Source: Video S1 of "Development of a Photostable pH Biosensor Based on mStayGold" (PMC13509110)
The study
The authors engineer a green fluorescent pH sensor, serapH1.0, from the protein mStayGold, characterise it in vitro, and test it in living cells.

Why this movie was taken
It is part of the cell-based test in human umbilical vein endothelial cells (HUVEC). Cells express serapH1.0 fused to the propeptide of von Willebrand factor (VWFpp), which is targeted to Weibel-Palade bodies, secretory organelles with an acidic lumen (about pH 5-6 when mature). The sensor is dim at acidic pH and bright near neutral pH. Cells are filmed live by epifluorescence 24 h after transfection. Histamine (100 µM) is given as stimulus; near the end 10 mM NH4Cl, a weak base that raises the pH of acidic organelles, is added. Single greyscale panel; each frame averages 5 raw frames taken at 10 per second, so 0.5 s apart. Printed clock 0.0 to 139.5 s. Scale bar length is not stated, nor is the meaning of the white square seen at top left in the last frame.

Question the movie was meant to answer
How does the sensor's fluorescence behave, over time and across the cell, during histamine stimulation and after NH4Cl?

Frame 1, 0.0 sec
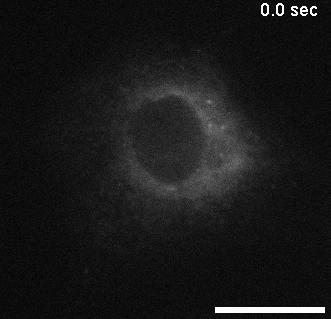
This endothelial cell stores von Willebrand factor in Weibel-Palade bodies, rod-shaped secretory organelles, and the filmed cell also makes VWFpp fused to serapH1.0. In endothelial cells generally, the propeptide enters the ER, which is near neutral, passes through the Golgi and is packed into granules that proton pumps acidify, so the sensor should be dim in mature granules. Histamine normally acts through H1 receptors to raise cytosolic calcium and drive granule fusion. An opening pore lets protons out, so a granule should flash at its own site, then fade if the soluble propeptide escapes. NH4Cl should later unmask cargo still held in acid.

At the start the cell looks unstimulated, although the histamine time is not marked. The sensor gives a weak, diffuse signal around a dark nucleus, stronger on one side. Exclusion from the nucleus fits cargo enclosed in membranes, and the haze is probably newly made fusion protein in the ER, perhaps with some in the Golgi, blurred by out-of-focus light. Only a few faint puncta stand out beside the nucleus; they could be immature, less acidic granules or other compartments. The periphery is almost dark, as expected if its granules are acidic, but a lack of granules there would look the same.

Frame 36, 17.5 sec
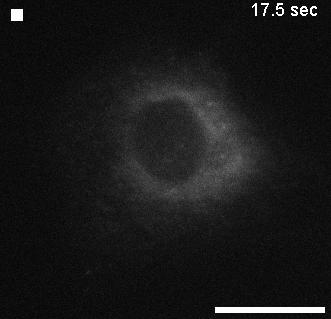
The cell has not visibly begun to release its Weibel-Palade bodies. No new bright site appears, and the sensor stays as a weak perinuclear haze, so most of its cargo remains in the same compartments at about the same pH. A white square turns on at 5.0 s and stays on; it probably marks histamine, which would correct my remark that its timing was unmarked.

If so, the cell has gone 12.5 s without a detectable fusion flash. In cardiac microvascular endothelial cells, exocytosis began about 2.6 s after 100 µM histamine took effect (PMC10003102), so much of this silence may be the time the drug needs to arrive and raise calcium, with the rest spent making granules fusion-ready. This sensor does not report calcium, so that step is unseen.

The perinuclear puncta lose and regain contrast in place, more likely a focus shift than a pH change. One faint peripheral spot was already present before the square, so it is not a response to it.

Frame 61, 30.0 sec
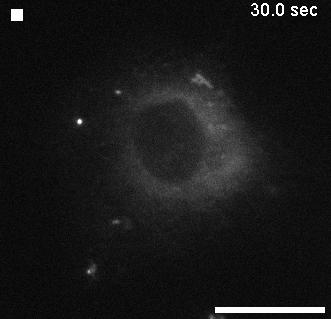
The cell has begun to release its Weibel-Palade bodies, probably driven by histamine-evoked calcium. The first new spot rises beside the nucleus from 18.5 s, about 13.5 s after the square, and brightens in steps over 4 s, as if its lumen neutralised gradually. Others follow at separate places, beginning at 22.5, 24.0, 25.5 and 28.0 s; the last becomes the brightest, roundest site within a second. Each is probably a granule whose fusion pore lets protons out and unquenches serapH1.0, so the periphery did hold dim, acidic granules. The perinuclear haze barely changes, arguing against cell-wide alkalinisation or refocusing.

Fates differ. The brightest site stays compact, perhaps behind a narrow pore. A rod-like site below the nucleus, lit from 22.5 s, breaks into a spot and a fainter patch, while the upper-edge site, a point at 25.5 s, enlarges within a second into an irregular patch that persists for seconds. Such spreading favours exocytosis over neutralisation of a closed granule; cargo may linger with unfurling VWF, unlabelled here. The pre-existing peripheral spot flashes at 24.0 s and then spreads too, so it, or a close neighbour, has joined the response.

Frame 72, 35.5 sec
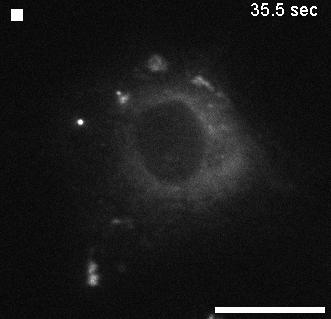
The cell is still releasing its stored granules, and three sites open within about half a second. At 32.0 s a new site appears beside the older spot near the nucleus, and within a second it widens into an irregular patch while its neighbour stays visible. At 32.5 s the lower peripheral site gains a second patch. These pairs probably mean that neighbouring granules fused in turn. Granule-to-granule fusion, or cargo spilling from the first site, could look similar.

Above the nucleus, another granule flashes as a bright point at 32.5 s, which by 33 s sits in a faint disc and then disperses as the disc widens with an uneven rim. Perhaps the propeptide is spreading from its pore under the cell, or filling a swollen fused granule. The disc is still there 3 s later. In other work, GFP-tagged propeptide left release sites with a half-time near 2.6 s at 37°C and 16 s at 18°C (PMC3214045), so this persistence may reflect slow dispersal at the bath temperature, not stated here, as well as retention on VWF.

The brightest spot stays compact, consistent with a restricted pore. My early expectation of quick fading has not held at most sites. The perinuclear pool is unchanged.

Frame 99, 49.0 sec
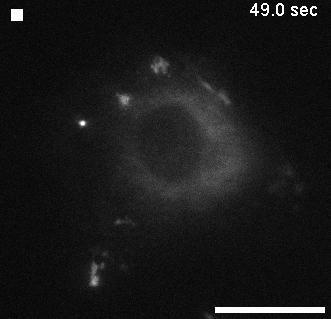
The cell is still secreting, but the burst has slowed, and most of the change is now in cargo already exposed. Beside the nucleus, the older compact spot loses its separate identity by 38 s and leaves a single irregular patch, as if its pore widened late and let the cargo spread. The disc above the nucleus becomes a broken ring by 40 s and then a lobed clump with dark gaps. That weakens my swollen-granule alternative and favours propeptide held on tangled, externalised VWF, although VWF itself is unseen.

Along the upper edge beside the nucleus, a second streak strengthens as the first thins, so another granule may have opened there, or cargo may be spreading along that edge. On the far side, a new release begins as a faint point at 42.5 s, flashes at 43 s and then spreads into separate fragments by 49 s, probably from a lightly loaded granule.

The brightest site remains compact about 21 s after its flash, so its cargo is still confined, at near-neutral pH. The perinuclear haze keeps its level.

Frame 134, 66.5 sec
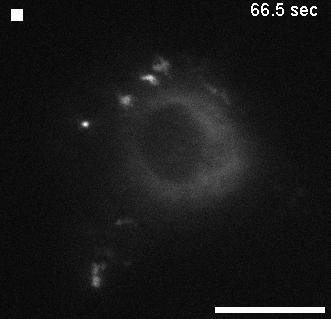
The cell can still open a stored granule almost a minute after the square appeared, though releases are now sparse. At 59.5 s, a dark gap between the lobed clump and the patch beside the nucleus gains an elongated site, bright by 60 s. The shape suggests a rod-like granule whose lumen neutralised before its cargo rounded up. By 63.5 s it is brighter and has grown a bent extension, probably as cargo leaves the rod through a widened pore. A second granule opening beside it could look similar.

Older sites are slowly losing their cargo signal. The far-side patch almost vanishes, the upper-edge streaks thin, and the lobed clump dims. The perinuclear haze falls much less, so bleaching alone is unlikely; propeptide is probably diffusing away from whatever holds it. The compact spot remains the exception, still concentrated about 38 s after its flash.

The cell also seems to be contracting or rounding. The nuclear outline has narrowed by about a tenth since release began, and the compact spot has moved steadily toward the nucleus. Histamine-driven actomyosin tension would do this, though a changing focal level could add to it.

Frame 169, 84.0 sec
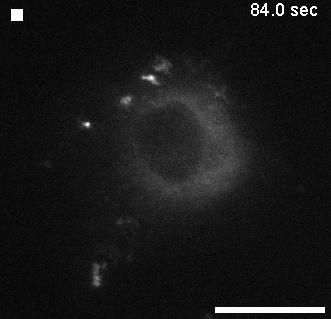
The cell has almost stopped opening new granules, and it is now mainly losing or rearranging cargo already exposed. The only candidate for a fresh release is a very faint patch in the outer cytoplasm, beyond the compact spot, present from about 79.5 s and still there at 84 s. It is probably a lightly loaded granule, though its weak signal leaves this uncertain.

The bent site that opened near 60 s keeps its shape and brightness, so its propeptide spread briefly and was then held, perhaps on VWF or in a partly collapsed granule. Nearby, the patch beside the nucleus shrinks and dims, while the upper-edge streaks break into a small irregular patch, so retention varies from site to site.

The compact spot now has a smaller core with a faint tail and has lost about a fifth of its peak signal, perhaps a slow leak or a change in granule shape. It keeps moving inward while the haze border on the opposite side of the cell also draws in, which supports contraction over simple drift. The perinuclear haze shows no clear rise, so there is no sign yet of NH4Cl neutralising remaining acidic stores.

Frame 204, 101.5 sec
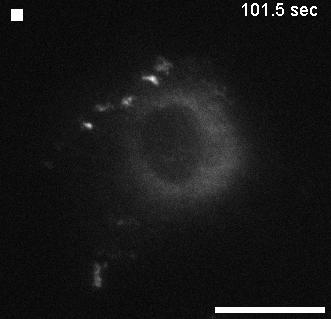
The cell still opens an occasional stored granule: one new release begins at 87.5 s, about 82 s after the square appeared. It lies in dark cytoplasm between the compact spot and the patch beside the nucleus. Its local onset, with no rise in the perinuclear haze, favours a single fusion over NH4Cl neutralising all acidic stores. A small compact spot comes first and within about a second spreads into an uneven, elongated patch, which gains a little more signal and then holds much the same form to 101.5 s. The brief compact stage suggests the lumen neutralised before the pore widened enough for cargo to spread. Propeptide was then retained, as at the bent site, which also persists.

The faint outer patch is still detectable, which makes a real, lightly loaded release more likely. The compact spot now looks slightly elongated. It remains concentrated about 73 s after its flash but has lost about a third of its peak signal, consistent with a slow leak. Elsewhere, the upper-edge remnant is nearly gone.

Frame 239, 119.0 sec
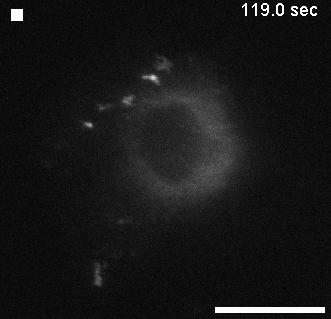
The cell has entered a quiet phase: no clear new granule release occurs over these 17 s, probably because few fusion-ready granules remain or the calcium drive has waned. Neither is measured here. The periphery could still hold acidic, dim granules, and with no general brightening there is no sign yet of NH4Cl reaching them.

Cargo already exposed is lost only slowly. The bent site and the patch beside the nucleus keep their shapes, the patch from the 87.5 s release thins and dims, and the faint outer patch weakens but stays detectable. The compact spot continues its slow dimming without spreading, to about half its peak signal 91 s after its flash. The perinuclear haze keeps its level on its brighter side, so bleaching is a poor explanation. Slow leakage through a narrow pore fits, but resealing with gradual reacidification could look similar. NH4Cl could help separate these: a reacidified granule should brighten again, whereas lost sensor should not.

The haze border has drawn in further and the nucleus remains smaller in outline than at the start, so the contraction has not relaxed.

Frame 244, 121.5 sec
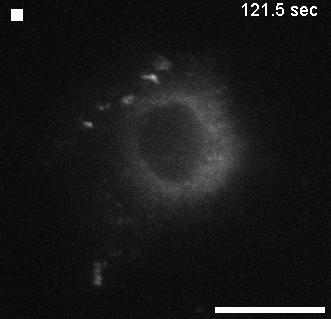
The cell is probably starting to lose the acidity of its internal stores, as if NH4Cl is arriving. In the last second the sensor signal rises around the nucleus, by about a quarter on the side where the haze was already strongest, and becomes grainier. Very faint new streaks also emerge in the cytoplasm below the nucleus. Exposed cargo does not brighten with them, so stronger illumination is unlikely. Ammonia crosses membranes and takes up protons inside acidic compartments, so it would unquench cargo in Golgi, immature granules and unfused Weibel-Palade bodies while adding little to cargo already exposed to the bath. ER cargo, which starts less acidic, should change less, but 10 mM NH4Cl also raises cytosolic pH in other cells (PMC3288054), and the ER could follow.

All structures blur at 120.5 s and then sharpen, perhaps because adding solution disturbed focus, and a new focal plane could also strengthen the haze. A continued rise with new discrete granules would favour neutralisation. The compact spot has not rebrightened, so reacidification there gains no support yet.

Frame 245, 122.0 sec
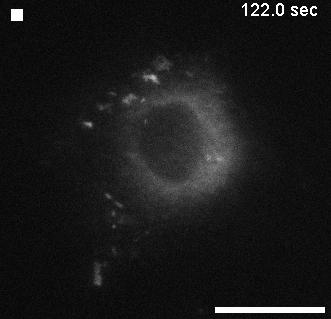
The cell is now losing the acidity of stores it had not released, and the discrete granules I said would favour NH4Cl have appeared. Within half a second, small spots and short rods light up at separate places: below the nucleus, where the faint streaks of 121.5 s sharpen into distinct rods, beside the older patches, over the nuclear edge, and as two bright points in the perinuclear haze. Histamine-evoked releases came mostly one at a time and often spread. This near-synchronous onset, with small shapes kept so far, fits ammonia unquenching serapH1.0 inside closed Weibel-Palade bodies. The perinuclear pair could instead be immature granules or Golgi. The haze itself also keeps rising, to about one and a half times its earlier level on the brighter side, so diffuse internal cargo is responding as well.

The dark cytoplasm therefore probably still held loaded, acidic granules, which weakens my idea that release stopped because few granules remained; few may have been fusion-ready. Exposed cargo changes much less, so refocusing is an unlikely full explanation. The compact spot has not clearly rebrightened, giving no support yet for reacidification there.

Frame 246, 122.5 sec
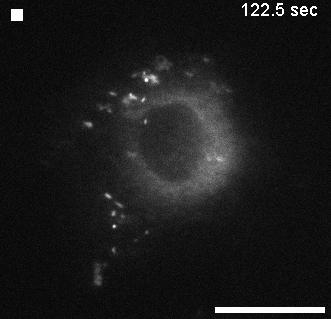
The cell's unreleased Weibel-Palade bodies continue to lose acidity, and more become visible within half a second. The rods and spots below the nucleus brighten in place without spreading, as do those at the nuclear edge, and faint new points emerge beyond the far upper side of the nucleus. Their fixed positions and still rod-like or compact shapes strengthen the case for ammonia neutralising closed granules, whose cargo cannot escape. They brighten unevenly, perhaps because granules differ in sensor load, starting pH or buffering.

The lobed clump, lower patch and compact spot barely change, as expected for cargo already near neutral pH, so reacidification of the compact spot gains no support. The haze, by contrast, has risen by about 70% on its brighter side since 119 s. Its cargo was therefore not all at a pH where the sensor is fully bright: Golgi and unresolved granules probably contribute, and the ER may be alkalinising with the cytosol. Bright points also appear at the bent site and in the patch beside the nucleus. These are probably closed granules among released cargo, though a fresh fusion or a reacidified remnant could look similar.

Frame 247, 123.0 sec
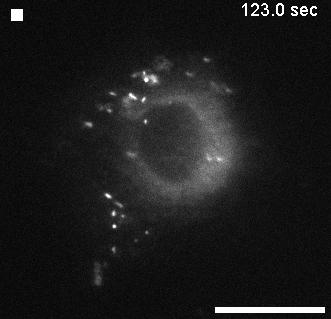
The cell's closed Weibel-Palade bodies are still losing acid, and the sensor in them keeps brightening rather than flashing and fading. The rods and spots below the nucleus, the spot over the nuclear edge and the points beyond the far upper side all strengthen in place. This sustained rise over more than a second probably reflects ammonia building up as the added solution mixes in, together with each granule's buffering.

Beside the nucleus, the bright point in the older patch now resolves into a straight rod that has not spread, which favours a closed granule over a fresh fusion. In other work, weak base also rounds these granules, but complete rounding was obtained with 3 h in NH4Cl (PMC4169479), so kept shapes after one second are no surprise.

The pair in the perinuclear haze sharpens and brightens too, so those compartments were also acidic. The haze gains a little more, to about 1.8 times its level before the addition, while the lobed clump, lower patch and compact spot hardly change.

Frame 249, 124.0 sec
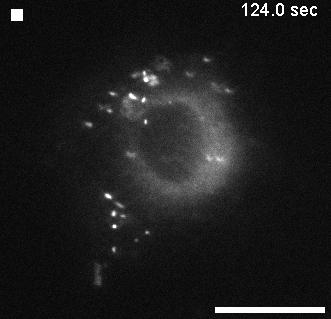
The cell's closed Weibel-Palade bodies are still losing acid and have reached little more than half of the signal gain they will need to match a fully neutral store, if the continuing rise is a guide. The rod beside the nucleus, its shorter neighbour and the spot over the nuclear edge strengthen further, and the brightest rods below the nucleus gain signal too, although their centres already saturate the picture and so look steadier than they are.

Granules keep their places and their rod-like or compact shapes, so there is still no sign of cargo escape. The perinuclear pair and the far upper points sharpen at 123.5 s and soften again by 124 s, as does the texture of the older patch, so focus is a likelier cause of those changes than reacidification. Beneath the old patch a diffuse glow has appeared where there was no signal before the addition, probably more acidic compartments lying out of focus. The compact spot and lobed clump show no further rise, but the haze keeps climbing, to about twice its level before the addition.

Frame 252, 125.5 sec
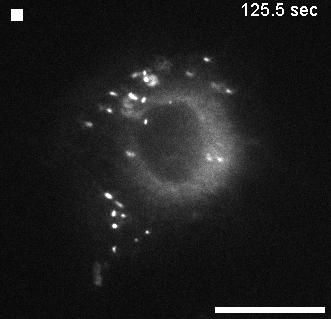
The cell's closed Weibel-Palade bodies are still gaining sensor signal, so their lumens have not yet settled at a new pH. The rise is seen in most of them once their whole signal is compared with 124 s, including the rods below the nucleus whose centres are already too bright to show it, the rod beside the nucleus and the far upper points. Granules differ in pace, which could come from local ammonia arrival, buffering or sensor load. No granule visibly spreads its cargo, and the rods keep their shape, so neutralisation has not triggered release within about 4 s.

In the older patch beside the nucleus, a curved strand becomes distinct from 124.5 s and persists. It lies just below the released patch, where there was no signal before the addition, so it is more likely an acidic compartment now losing acid, such as a curved granule, than retained propeptide. The far upper points and the perinuclear pair sharpen again, as does the nuclear border, so focus adds to their apparent gain. The lower patch shows no rise, while the haze still creeps upward.

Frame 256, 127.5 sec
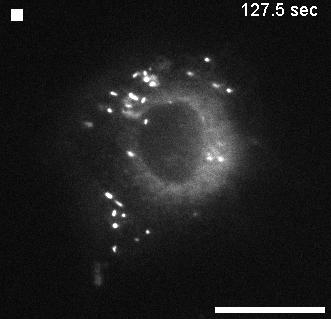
The cell's closed Weibel-Palade bodies are still slowly brightening, more gently than before, so most are probably close to their new pH. At the bent site, which had kept its released cargo since about 60 s, a second bright point emerges beside the first by 126.5 s and strengthens to 127.5 s without spreading. Its gradual rise begins before the general sharpening, so focus alone is unlikely. It is probably another closed granule losing acid late, perhaps because its lumen is better buffered. A remnant that had resealed and reacidified, or a fresh fusion with a narrow pore, remains possible.

The extra crispness at 127.5 s in the far upper points, the nuclear-edge granule and the strand in the older patch arrives together with a sharper nuclear border, so focus adds to their apparent gain. That sharpening shows a far upper haze to be a short rod, probably an intact granule rather than spread cargo. The perinuclear haze has now risen to a little over twice its level before the addition. Rods keep their shape about 6 s after neutralisation began, with no visible cargo escape.

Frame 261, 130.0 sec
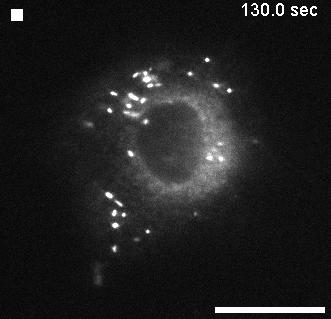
The cell's closed Weibel-Palade bodies have now reached a steady signal about 8 s after neutralisation began: the rods below the nucleus stop gaining and keep their places and shape, with no visible rounding or cargo escape. Their raised pH is therefore being held, or the sensor has reached its maximum.

The bent site is still changing. Its second bright point stretches at 128 s, and by 128.5 s it is two short pieces lying end to end, which stay compact to 130 s. Two closely packed granules, now resolved, would explain this best, so my single late granule was probably too simple. A granule rearranging, or a fresh fusion that redistributes its cargo, cannot be excluded, but no spreading patch forms.

In the perinuclear haze, a third point becomes distinct by 128.5 s and persists near the pair. It may be another acidic Golgi element or immature granule losing acid. Focus is shifting too, since the far upper granules tighten while the one over the nuclear edge softens, so this gain and the sharper strand in the older patch are uncertain pH readings.

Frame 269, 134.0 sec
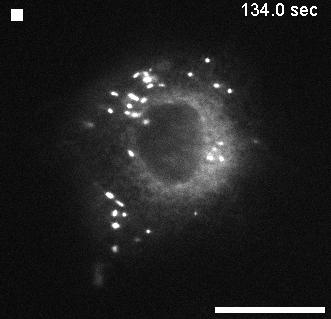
The cell's closed Weibel-Palade bodies hold their raised pH about 12 s after neutralisation began. The rods below the nucleus and along its edge keep their signal and shape, and no granule releases a spreading cloud of cargo.

The older patch beside the nucleus is still changing. By 131.5-132 s its curved strand brightens and resolves into a small spot and a longer piece, both still distinct at 134 s. Two closed granules that lost acid late would explain this; propeptide held on VWF would not, because this place was dark before the addition. One curved compartment crossing the focal plane remains possible.

In the perinuclear haze, a fourth point emerges between the others by 132 s and persists, probably another Golgi element or immature granule losing acid, though focus may contribute. Near the lobed clump, a short streak shrinks and shifts slightly away from its neighbour, perhaps a granule moving or tilting. The haze has levelled off at about 2.4 times its level before the addition, too large a gain if its cargo had already sat at a pH where the sensor is fully bright.

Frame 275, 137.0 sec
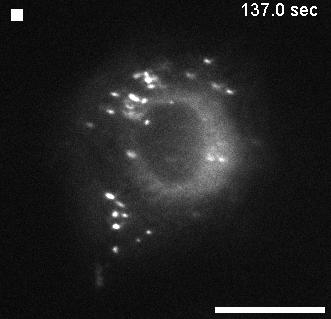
The cell's closed Weibel-Palade bodies still hold their raised pH about 15 s after neutralisation began. The rods below the nucleus and along its edge keep their places, and no spreading cloud of cargo appears.

Most of the apparent change reflects granules sitting at different depths, because focus steps at 135.5 s and again at 137 s. At the first step, the granule over the nuclear edge tightens into a short rod while two of the four perinuclear points fade. At the second, the far upper granules smear together, so their elongation is not a change in granule shape. A tiny point at the upper nuclear border appears with the first step, probably another compartment brought into focus.

In the older patch, the small spot and longer piece merge into one curved strand at 135.5 s, which blurs by 137 s. The merger comes with the focus step, so it does not show that two granules joined; they may be two granules at slightly different depths or one curved acidic compartment.

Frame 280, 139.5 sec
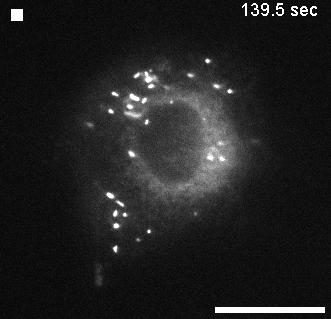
The cell's closed Weibel-Palade bodies still hold their raised pH about 18 s after neutralisation began, with no sign of reacidification, cargo escape or rounding. The far upper granules separate again into compact bodies and the one over the nuclear edge becomes a crisp rod. They sharpen together, so this is returning focus rather than a further pH rise, and the perinuclear haze stays level at its raised value. At least one of the faded perinuclear points returns for the same reason.

In the older patch, a compact spot and a thin curved strand are distinct again by 138-138.5 s, so their blurring was a focus effect. The spot is probably a closed granule, and the strand another acidic compartment, perhaps a curved granule. The lower patch stays diffuse even in this sharper focus and has lost about a third of its signal since 119 s, supporting spread, exposed cargo that is still being lost.

Overall, serapH1.0 reported sparse, local histamine-evoked openings, then near-synchronous unmasking of the acidic reserve together with a broad rise in the perinuclear pool, probably by NH4Cl.

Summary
Endothelial cells store VWF and its propeptide in acidic Weibel-Palade bodies, where serapH1.0 is quenched; fusion with the plasma membrane or loss of acidity unmasks it. At 0.0 s this cell shows mainly perinuclear haze, probably ER and Golgi cargo, and a nearly dark periphery. The square appears at 5.0 s, probably marking histamine. From 18.5 s granules open singly or in small groups, most densely around 24-33 s, with sparse later releases at 42.5, 59.5, about 79.5 and 87.5 s. Each usually starts as a point or rod; much of the propeptide then spreads locally and lingers, probably held on unseen VWF, while one site stays compact. Meanwhile the nuclear outline and the haze border draw in, so the cell probably contracts. Release is quiet by 119 s. From about 121 s the haze rises, and at 122.0 s many separate rods and spots begin to light up almost together. They brighten until about 129 s and keep their place and shape to 139.5 s, as expected if NH4Cl neutralises closed granules. Exposed patches dim meanwhile, so the cell still held an unreleased acidic reserve.

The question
The movie answers this clearly for the pattern and partly for the mechanism. During histamine, the sensor brightens locally and asynchronously, then spreads, lingers or slowly dims, while the haze never rises cell-wide. After the probable NH4Cl addition it brightens over about 7 s in many small granules across the cell and stays bright to 139.5 s. The haze rises too, to about 2.4 times its earlier level on its brighter side, so the sensor also had room to brighten there: Golgi and unresolved granules probably contribute, and the ER may alkalinise with the cytosol. Neither addition is explicitly labelled, focus shifts and saturated granule centres affect some readings, and no pH calibration, membrane or VWF marker, or unstimulated control is shown. Fusion and absolute pH therefore remain inferences.

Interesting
1. The compact site stays concentrated for about 90 s while slowly falling to half its peak signal, and does not recover after NH4Cl. This could mean a narrow pore that slowly leaks propeptide, or cargo that is itself barely mobile: in transiently fused granules, GFP-tagged propeptide was mostly immobile (PMC4169479). NH4Cl argues against reversible reacidification, and the steady haze before it against much bleaching. Confidence is moderate. Adding external dextran dye and switching bath pH would show whether the pore stays open.

2. Closed granules light up beside sites that had already released, including two pieces at the bent site and a rod in the patch beside the nucleus. Neighbours may differ in fusion readiness, although resealed remnants could look similar. Confidence is moderate to low. Two-colour TIRF with Rab27a or another granule-membrane marker, plus external dye, could separate them.

3. Exposed cargo keeps being lost after 122.0 s: the lower patch and the compact site each lose about a third of their signal between 119 and 139.5 s, faster than in the 17 s before. Added fluid may wash propeptide off VWF, or ionic conditions may weaken binding; the brighter surrounding haze or focus could contribute. Confidence is low. Live VWF labelling with buffer-only and NaCl additions would test this.

